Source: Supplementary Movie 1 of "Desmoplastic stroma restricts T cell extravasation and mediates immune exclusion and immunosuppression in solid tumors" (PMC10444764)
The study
The authors give mice bearing pancreatic tumours T cells carrying a receptor (CAR) against either FAP, a protein on some tumour fibroblasts, or mesothelin, a protein on the tumour cells. They image fresh tumour slices to follow the T cells, the stromal cells and the collagen matrix.

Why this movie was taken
It is the control. The mouse received T cells transduced with the empty MigR vector (EGFP, no CAR), and the tumour was removed 7 days later. A live 500 µm slice of a 4662 mouse pancreatic tumour was filmed by two-photon microscopy in the tumour stroma. Green: EGFP T cells. Magenta: stromal cells (anti-CD90.2). Cyan: mCerulean tumour cells. Grey/white: fibrillar collagen (second harmonic signal, no label). Movies are maximum projections of 70-90 µm stacks with 5 µm steps. There is no printed clock, and the frame interval of this file is not clearly stated. Scale bar 100 µm.

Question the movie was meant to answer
Where are the control T cells in the stroma, do they move, and do they contact stromal cells, collagen fibres or tumour cells?

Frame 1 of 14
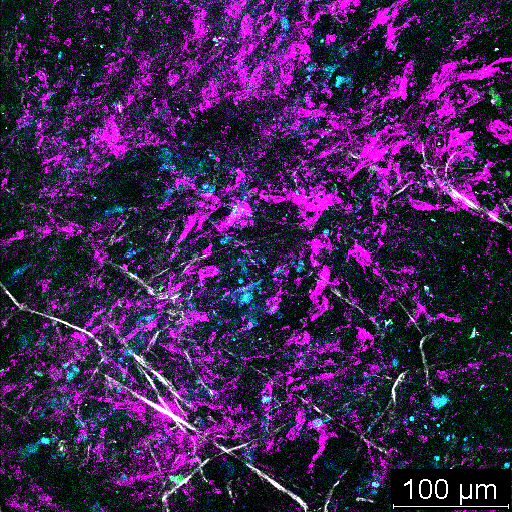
This is the stroma of a pancreatic tumour, where CD90.2-positive stromal cells, mostly fibroblasts, share the space with tumour cells and the fibrillar collagen that fibroblasts typically deposit. CD90.2 is also Thy-1.2, which many mouse T cells carry, so a few small labelled cells could be host lymphocytes. In other tumours, T cells crawl through such tissue by amoeboid movement, often along fibres, and dense matrix can slow or divert them. These EGFP T cells carry no CAR, so they show how activated T cells behave without engineered recognition of FAP or mesothelin. The slice has no circulation, so only cells already in the tissue can be followed.

At the start, the stroma dominates: elongated CD90.2-positive cells form an irregular network, and mCerulean tumour cells lie scattered singly or in small clusters rather than in a solid nest. Collagen is gathered into long, partly branching bundles, with open matrix between them. Convincing EGFP T cells are few: one or two lie near the stroma-rich margin, and another sits beside a forked collagen bundle. Several smaller specks carry mixed signals and may be autofluorescent debris. That T cell may be touching the fibre, but a projection through 70-90 µm can superimpose separate depths. Motility cannot yet be judged.

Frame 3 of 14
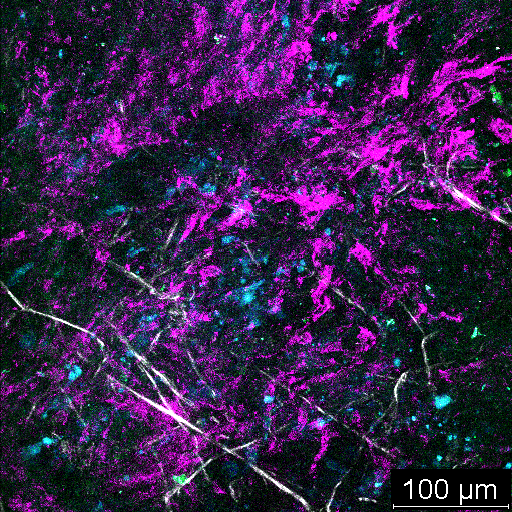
The EGFP T cells stay where they were over these two intervals. The cell by the forked collagen bundle shifts only about 2 µm, less than its own diameter, and fibres and tumour cells across the field shift as much, so the tissue settled and carried it rather than the cell crawling. The T cells near the stroma-rich margin also keep their places and show no clear directional advance. The first cell's unbroken association with collagen makes contact a little more plausible, though the projection still cannot prove it.

This lack of movement needs a cautious reading. In other tissues, T cells often halt on recognising antigen, but these have no CAR, so confinement by matrix, weak chemokine cues or poor cell health are other possibilities. With the frame interval unknown, slow crawling could also be missed.

The main collagen bundles persist, but CD90.2 label falls by about a fifth across the whole stromal network, more like bleaching of the antibody dye than loss of fibroblasts. Two mCerulean patches beside a cell-poor hollow vanish in the first interval, just as the tissue settles. They may have left the imaged depth then, although tumour-cell lysis would look similar.

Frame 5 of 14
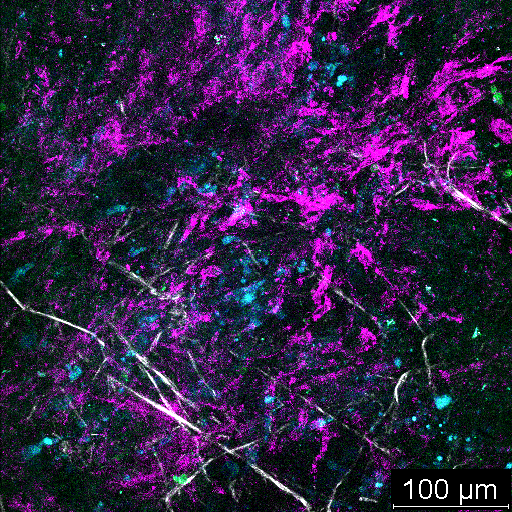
The EGFP T cells are still staying in place, so the persistent arrest here needs no CAR binding to FAP or mesothelin. The cell at the forked collagen bundle stays at the same point along the fibre, neither sliding along it nor leaving. Activated T cells in other tissues can hold onto collagen through integrins such as α1β1, so adhesion is possible, but a cell wedged among fibres, or simply inactive, would look the same. The T cell near the stroma-rich margin changes its outline slightly, but the change is too small to distinguish membrane probing from noise, and its position is unchanged. Neither cell makes a clear new contact with a tumour cell.

The main bundles keep their branch points and angles, so the stromal cells are not visibly pulling on the matrix. CD90.2 label keeps dimming over the whole network, which fits continued dye bleaching. One tumour cell left of the main collagen bundles behaves differently: it loses about a third of its mCerulean and turns grainy while the fibres and specks around it hold steady. It may be starting to leak or condense, or it may lie at the edge of the imaged depth.

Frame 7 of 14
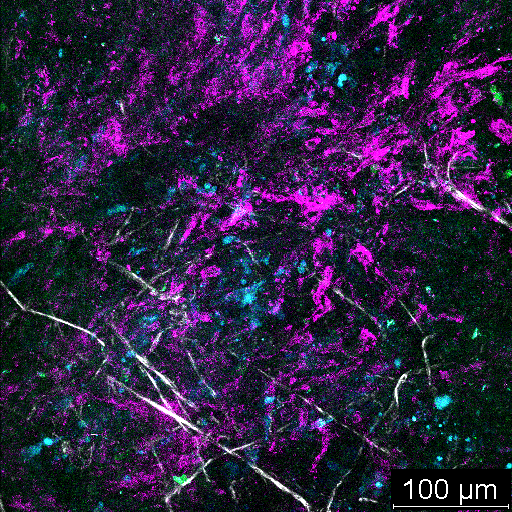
The control T cells remain arrested. The EGFP T cell at the forked collagen bundle keeps its contact-like position, and those beside the stroma-rich margin also stay put, with only slight outline changes. These cells could be alive and making small membrane movements without travelling, but the signal is too noisy to show that. Staying beside one fibre for this long fits adhesion or confinement better than a brief passing encounter, though inactive cells would do the same.

The tumour cell left of the main collagen bundles that had begun to dim loses nearly all its mCerulean in place, most of it in the first of the two intervals, leaving only a small bright body beside its former position. No convincing T cell touches it. Nearby fibres and specks do not change at that moment, and a projection this deep should lose a mid-depth cell only through a large drift. Membrane rupture that lets soluble mCerulean escape is therefore a strong possibility (in dying macrophages, soluble proteins of all sizes leak out; PMC10611922), although a cell lying at the very edge of the imaged depth could still slip out. The main fibres and the stromal network hold their arrangement, giving no sign of active matrix remodelling.

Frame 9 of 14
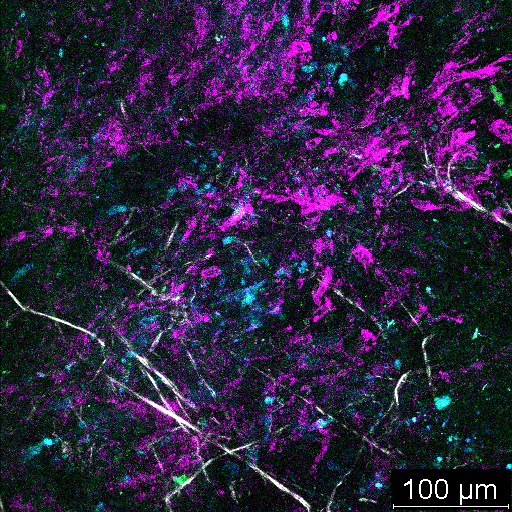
The control T cells remain arrested, but one changes shape. The two-lobed EGFP cell beside the stroma-rich margin lengthens from about 16 to 19 µm while its body stays in place, so it may be extending a process without crawling; two touching T cells, one brightening, would look similar. The cell at the collagen fork keeps its position, and no EGFP cell makes a new contact with a tumour cell.

Tumour cells in the cluster near the upper stroma are less static. One spreads sideways and its brighter neighbour turns and becomes more compact, so the interval between frames is long enough for some cells to reshape visibly while the T cells stay anchored.

The stroma keeps its architecture. One spindle-shaped CD90.2-positive cell next to a short collagen rod fades in place, while the rod stays put and bright. CD90.2 label is falling throughout the field, so bleaching probably explains much of this, although this cell fades faster than average and could also be losing label or shifting slightly in depth. No neighbouring fibre moves, so nothing suggests that it is pulling on or laying down matrix. The main mCerulean tumour cells persist, with no visible sign of T cell killing.

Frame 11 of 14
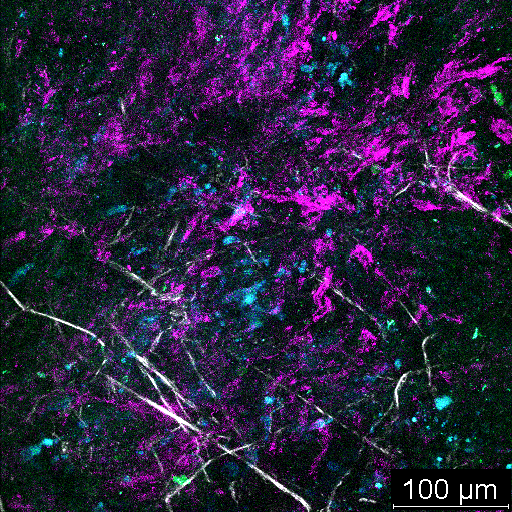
The established control T cells remain arrested. The EGFP cell at the collagen fork and those beside the stroma-rich margin keep their positions, with no new tumour-cell contact. A weak, rounded EGFP-like signal about the size of a lymphocyte now stands out just below a bright CD90.2-positive cell among the stromal cells. It has not arrived: its own brightness has been nearly constant since the start, while the CD90.2 label over it has fallen by more than half and uncovered it. It is probably a stationary T cell, although autofluorescence cannot be excluded. If real, it places a CAR-negative T cell within the stromal network, but overlap in projection does not establish contact.

One CD90.2-positive cell near a collagen fibre now looks like an arch as its weaker centre fades below its rim. Its thin trailing strand has been there from the start, and surrounding fibres keep their branch points and angles, so dimming label is likelier than contraction.

The bright tumour cell in the upper cluster widens and gains small rounded lobes. These could be blebs of a stressed or dying cell, or ordinary protrusions, and no EGFP cell lies beside it.

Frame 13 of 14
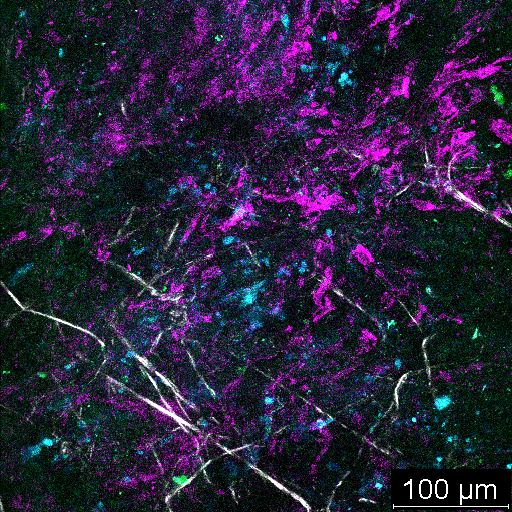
The control T cells stay arrested almost to the end of the recording: the EGFP cell at the collagen fork and those beside the stroma-rich margin neither advance nor elongate further, and none makes a new contact with a tumour cell. The faint EGFP-like signal among the stromal cells also persists in place, as expected of a stationary object uncovered by fading CD90.2, but this does not prove it is a T cell.

One elongated tumour cell beside a thin collagen fibre loses most of its mCerulean in place over two intervals. No EGFP cell lies nearby, and no swelling or fragments appear. The fibre beside it neither fades nor moves, and no new fibres appear there, so nothing independent shows a depth shift. Leakage through a failing membrane and exit from the imaged depth are both possible; T cell killing is unsupported.

The bright tumour cell in the upper cluster keeps its rounded lobes. The arch-shaped CD90.2-positive cell keeps its place and its dim centre, with only small, noisy changes in outline, and it displaces no nearby collagen.

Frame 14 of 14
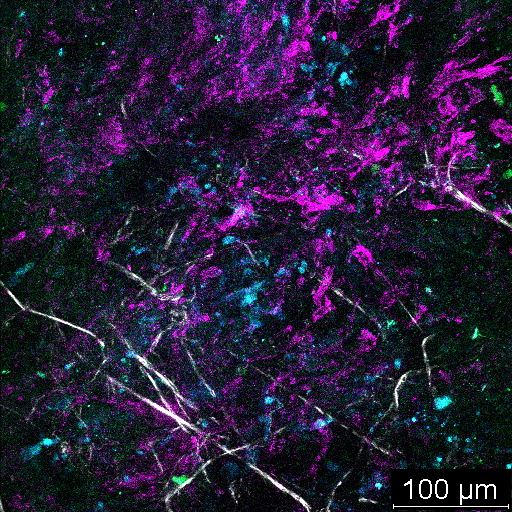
The control T cells finish as they began, arrested in the stroma: the EGFP cell at the collagen fork and those beside the stroma-rich margin hold position, with no new tumour-cell contact. The faint EGFP-like signal among the stromal cells also stays put. CAR recognition of FAP or mesothelin therefore cannot explain this arrest. Adhesion, confinement, weak guidance cues or poor viability remain possible, and with so few cells and an unknown frame interval, slow migration cannot be excluded.

The CD90.2-positive arch and its thin strand look crisper, but the background drops across the whole field in this one frame, so faint structures stand out without the cell having moved. CD90.2 is a surface protein, so a stronger rim around a weaker centre is what a labelled cell body can look like. Fine collagen also seems clearer for the same reason, while the main bundles keep their branch points, so no matrix remodelling or T cell killing is evident.

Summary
In pancreatic tumour stroma, T cells share space with fibroblasts, collagen and scattered tumour cells. In other tumours, adhesion, guidance cues and matrix density determine whether T cells crawl or stop. Times here are frame numbers, because the interval is unknown.

From frame 1 to 14, the few convincing control EGFP T cells stayed put: one at a forked collagen bundle and others beside the stroma-rich margin. Early shifts of about 2 µm matched those of the whole tissue. One two-lobed margin cell lengthened from about 15 to 19 µm, mostly by frame 9, without travelling. A faint EGFP-like signal among stromal cells was present throughout and was uncovered as CD90.2 label faded; its identity is uncertain.

The main collagen bundles kept their branch points, so the matrix was not visibly remodelled. CD90.2 label fell steadily by about half, which fits bleaching. Tumour cells changed more: two patches vanished in frames 1-2, one cell lost mCerulean mainly in frames 5-6 and another over frames 11-13, and a small cluster reshaped from about frame 6. No T cell touched the cells that faded. Lysis and exit from the imaged depth both remain possible.

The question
The movie answers partly. Control T cells are sparse in this field and lie at the stroma-rich margin and beside collagen. They do not measurably travel: frames 1, 5, 9, 11 and 14 show the same cells in the same places. After correction for tissue drift, about 90% of the bright EGFP area at the start is still EGFP-positive at the end; in the paper's day-7 FAP-CAR stroma movie only about 40% is, so many of those cells shift. Slow crawling remains possible here because the intervals are unknown.

The cell at the collagen fork probably contacts the fibre, since their association lasts throughout. Contact with stromal cells is possible at the margin and, if the faint signal is a T cell, within the network. No clear contact with tumour cells appears. Projection through 70-90 µm prevents proof of any contact, and so few cells cannot represent the whole stroma.

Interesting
The two-lobed EGFP T cell at the margin shows little CD90.2 signal, although many mouse T cells carry Thy-1.2. It may come from a Thy-1.1 donor, have low surface Thy-1, or be poorly reached by antibody. Confidence is low to moderate, because the other EGFP signals overlap labelled stroma or are hard to separate from it. Checking donor genotype and staining dissociated cells for both alleles would test this.

CD90.2 signal falls in every part of the field, fastest where it starts dim, while collagen brightness holds. The same steady fall occurs in the paper's day-7 mesothelin-CAR stroma movie, so dye bleaching is likeliest; internalisation or shedding of the antibody-bound protein could add to it. Varying laser exposure and using a genetic fibroblast reporter could separate these.

Tumour cells fade and gain rounded lobes without T cells nearby, and small, round mCerulean bodies sit near a larger tumour cell throughout. Spontaneous death in the slice could explain all three, with the bodies as apoptotic fragments or material inside phagocytes. The changes are fairly certain; their cause is speculative. A membrane-integrity dye during imaging, with cleaved caspase-3 and macrophage staining afterwards, would test this.

